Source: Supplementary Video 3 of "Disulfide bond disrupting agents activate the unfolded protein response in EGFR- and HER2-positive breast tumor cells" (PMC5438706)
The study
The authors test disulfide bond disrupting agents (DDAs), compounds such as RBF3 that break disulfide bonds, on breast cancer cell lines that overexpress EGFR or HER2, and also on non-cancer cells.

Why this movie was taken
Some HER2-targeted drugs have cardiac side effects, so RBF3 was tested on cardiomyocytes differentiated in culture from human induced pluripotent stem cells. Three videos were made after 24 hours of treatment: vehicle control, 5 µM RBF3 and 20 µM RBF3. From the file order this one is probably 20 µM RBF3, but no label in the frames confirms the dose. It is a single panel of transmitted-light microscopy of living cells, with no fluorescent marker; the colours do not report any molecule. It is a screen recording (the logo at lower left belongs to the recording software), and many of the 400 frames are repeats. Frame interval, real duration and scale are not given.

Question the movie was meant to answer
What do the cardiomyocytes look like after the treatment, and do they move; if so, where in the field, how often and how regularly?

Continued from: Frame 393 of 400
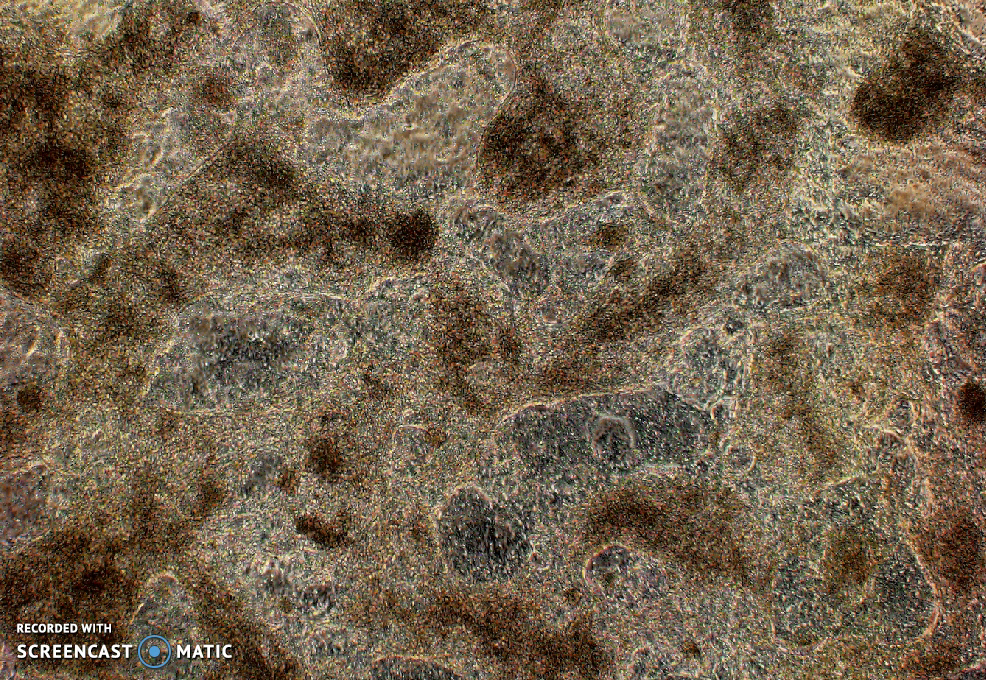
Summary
The human stem-cell-derived cardiomyocytes form an attached, multilayered sheet that keeps contracting and relaxing after treatment, but as several regions with different rhythms. Such cells normally depolarize spontaneously, release calcium, shorten their myofibrils and relax as calcium is cleared; the movie shows only the mechanical result. The outer edge beside the long dense band beats most often and most evenly, about 23 times, every 16 to 18 frames, and the band follows about 5 frames later. The strip beyond the large thin area beats about 17 times. It starts nearly in step with the edge (frames 10, 29, 47), falls behind, and then leaves repeated gaps of 27 to 32 frames. The central mound, clearest from about frame 112, contracts in groups of three, missing the edge beats near 164, 234, 303 and 371, every fourth one. The dark corner mound beats about eleven times, starting near 12, 41, 79, 116, 156, 192, 235, 272, 309, 349 and 380. Strokes keep a similar size in most regions, and mounds, ridges and thin areas keep their layout, with no new gaps or obvious detachment.

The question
Largely answered. The cardiomyocytes remain a connected sheet with dense mounds and thin areas, and nearly all of the field moves, including the small clumps; the tissue just below the corner mound moves least. Mean intervals are about 17 frames at the edge and band, 23 in the strip (the centre is similar), and 37 in the corner mound. The edge is regular; the centre and strip are regularly irregular; the corner varies, mostly from 36 to 43 frames, with a first interval of about 28 and a last of about 31. The edge's even spacing shows that repeated frames do not create the irregularity. Beats per minute cannot be given, because real time is unknown, and the dose is unconfirmed. In the companion video that is probably vehicle, regions also differ slightly, near 15 and 16 frames; in the one that is probably 5 µM the field beats about every 13. If recording speeds match, this field is slower and less unified, but one field per condition cannot show that RBF3 is the cause.

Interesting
First, the centre answers three of every four edge beats, starting close to the edge beat and slipping 2 to 5 frames later before the miss. This resembles Wenckebach periodicity, or group beating (PMC11604727), and may reflect excitation crossing poorly coupled tissue; weak interaction between two pacemakers is the main alternative. I am fairly sure of the pattern, not its cause. Voltage imaging while pacing the edge would test it: under conduction block, slower pacing should restore one-to-one beating.

Second, the corner mound keeps no fixed timing with the edge or the strip, and its interval, about 37 frames, is not simply twice the edge's. That argues against 2:1 block and for its own pacemaker. Each contraction lasts about 15 to 18 frames, while the rests between vary from about 11 to 25, so pacemaker timing may vary more than the contraction. Confidence is moderate; electrical recording across both regions would test it.

Third, the strip often tightens just before the central mound turns opaque, but each strip beat also falls 12 to 19 frames after the mound's previous one in the later groups. The strip may therefore be a late follower rather than a leader. Confidence is low; calcium imaging, then blocking myosin to remove passive pulling, would separate these.

